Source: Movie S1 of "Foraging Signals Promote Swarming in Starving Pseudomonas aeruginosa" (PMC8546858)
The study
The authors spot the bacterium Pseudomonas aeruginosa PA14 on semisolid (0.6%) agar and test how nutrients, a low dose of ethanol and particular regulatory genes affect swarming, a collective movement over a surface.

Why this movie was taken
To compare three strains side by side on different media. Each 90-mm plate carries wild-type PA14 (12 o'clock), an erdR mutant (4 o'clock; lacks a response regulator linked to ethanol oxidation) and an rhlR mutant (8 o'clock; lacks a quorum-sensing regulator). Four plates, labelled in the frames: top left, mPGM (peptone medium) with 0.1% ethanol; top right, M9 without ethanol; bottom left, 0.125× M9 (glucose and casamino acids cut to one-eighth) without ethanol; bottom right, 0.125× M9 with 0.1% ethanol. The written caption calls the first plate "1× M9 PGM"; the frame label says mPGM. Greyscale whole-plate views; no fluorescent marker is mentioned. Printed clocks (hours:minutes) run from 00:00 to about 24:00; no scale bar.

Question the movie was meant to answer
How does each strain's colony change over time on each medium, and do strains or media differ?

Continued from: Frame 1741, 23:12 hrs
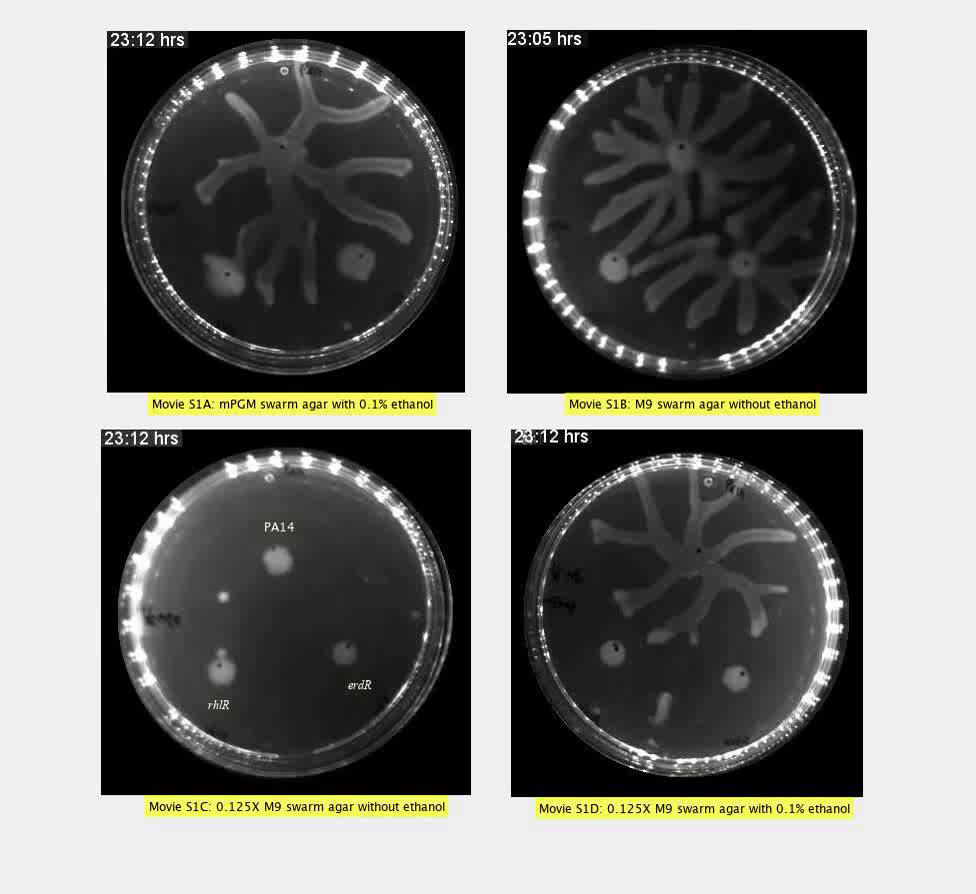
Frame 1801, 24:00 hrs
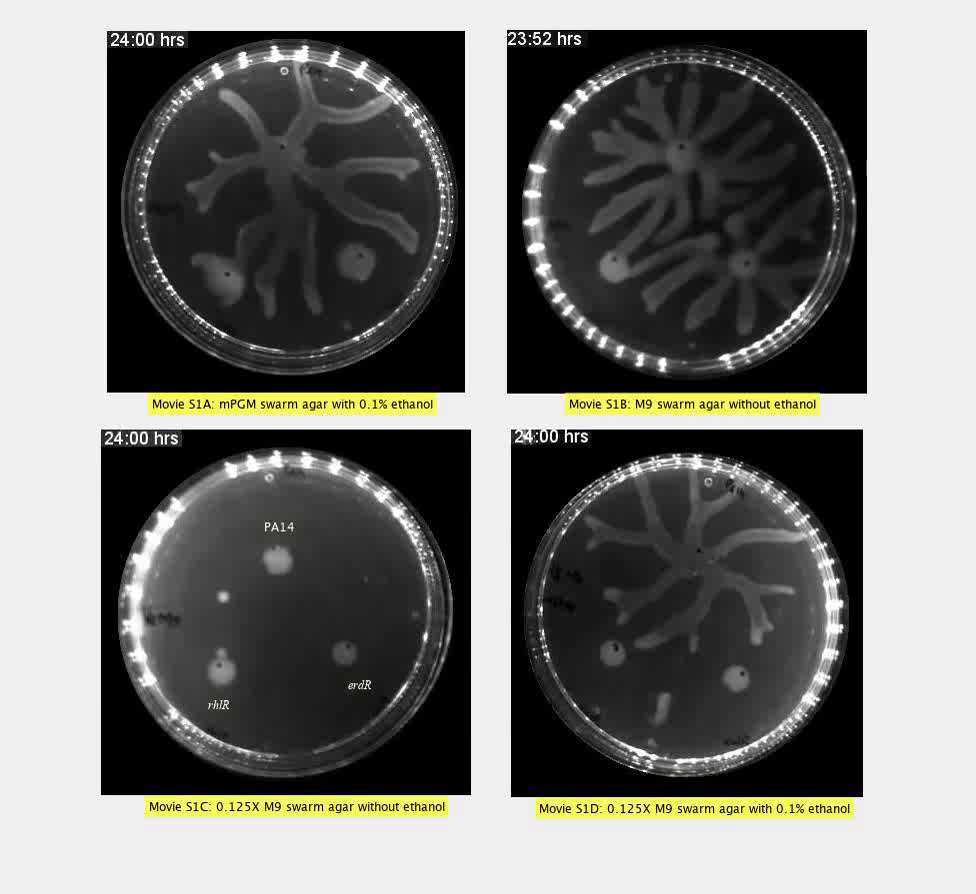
The *rhlR* colony's bulge on mPGM has become a true swarming arm: it narrows, curves toward the plate edge and advances about 3 mm in under an hour. That is close to wild-type tip speed and far faster than the disc's earlier widening, so cells are being moved rather than just multiplying. The opposite flank also pushes outward, more broadly, and the side joined to wild type keeps thinning, as if material is being driven away from the junction. Wild-type cells spreading through the colony would look the same, so rescue of *rhlR* by wild-type surfactant remains unproven. On full M9, *rhlR* still has no arm about three hours after wild type touched it, and an *erdR* tip has now joined it too, so contact alone does not set the colony moving.

Wild type is still swarming on both ethanol plates at 24:00. Its tips keep splitting on both, and on mPGM one tendril grows a side branch, so its fronts are still unstable and not exhausted. On full M9 the swarms hardly advance, again fitting crowding or depleted food.

*erdR* has no tendrils on either ethanol plate after a full day, making a short delay unlikely, although a longer one is possible. Without ethanol on one-eighth M9, wild type stays a scalloped patch, so ethanol's benefit has lasted to the end.

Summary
*P. aeruginosa* swarms when a dense population makes enough surfactant and wet film for flagella to drive groups outward, steps known from earlier work and not imaged here. All strains first grew in place, becoming visible from about 01:30 to 03:00, and stayed confined past 06:04. Wild type broke out on full M9 at about 08:00 to 08:35, on one-eighth M9 with ethanol at about 10:00, and on mPGM at about 10:10. *erdR* followed on full M9 only.

Tendrils lengthened at their tips by about 2 to 4 mm per hour, split repeatedly and put out side branches. They slowed on crowded M9 after about 18:00 and nearly stalled after 20:48, probably through lack of space or food, but kept advancing on both ethanol plates to 24:00. Without ethanol on one-eighth M9, wild type grew dense yet remained a scalloped patch. *rhlR* built dense colonies that stayed confined, except on mPGM, where an arm grew from its colony after wild type reached it. Growth and swarming are thus separate steps.

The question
The movie answers clearly that strains and media differ, but only partly why. At 15:12 and 24:00, *rhlR* has no independent swarm on any plate, wild type swarms on three, and *erdR* on one. Comparing the one-eighth M9 plates at 15:12, 20:48 and 24:00 shows that ethanol accompanies wild-type swarming when nutrients are scarce, and that *erdR* does not gain this benefit. Full M9 shows that *erdR* can swarm. This movie has no ethanol-free mPGM plate, but the paper's Movie S2 shows PA14 confined there for about 50 hours, and making tendrils within about three hours when ethanol is added at 11:45. Wild type's mPGM swarm therefore probably also depends on ethanol, and *erdR* failing there fits an inability to use it. ErdR homologues and earlier *P. aeruginosa* work also link it to acetate use (PMC8402216), so the block could lie at that later step. With one plate per condition and no complemented mutants, ethanol metabolism as the cause is an inference.

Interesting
1. The *rhlR* colony on mPGM begins to deform within about 40 minutes of wild type joining it (20:48) and then sends out an arm (23:12, 24:00), yet on full M9 *rhlR* stays a disc about three hours after contact. Wild-type surfactant may mobilise *rhlR* cells, or wild-type cells may have spread through the colony. Even mixtures of wild type and *rhlR* swarmed very poorly in another *P. aeruginosa* strain (PMC2848674), so simple rescue is not assured. I am confident of the sequence, not the cause. Differently labelled strains, a rhamnolipid-deficient neighbour and added purified rhamnolipid on both media would separate these.

2. Swarming wild-type and *erdR* tips that face each other on M9 stop a few millimetres apart by about 17:00, yet tips of both reach *rhlR* (20:48, 23:52). Surfactant from both sides may be needed for repulsion. Confidence is moderate, as encounters are few. Surfactant mutants and surfactant imaging could test this.

3. Wild type makes fewer, longer, more widely spaced tendrils on both ethanol plates than on full M9 (24:00). Ethanol or medium composition may alter film properties or branching. The pattern is clear but the cause is not, since nutrients also differ. An ethanol dose series on each medium, with surfactant measurements, would help.

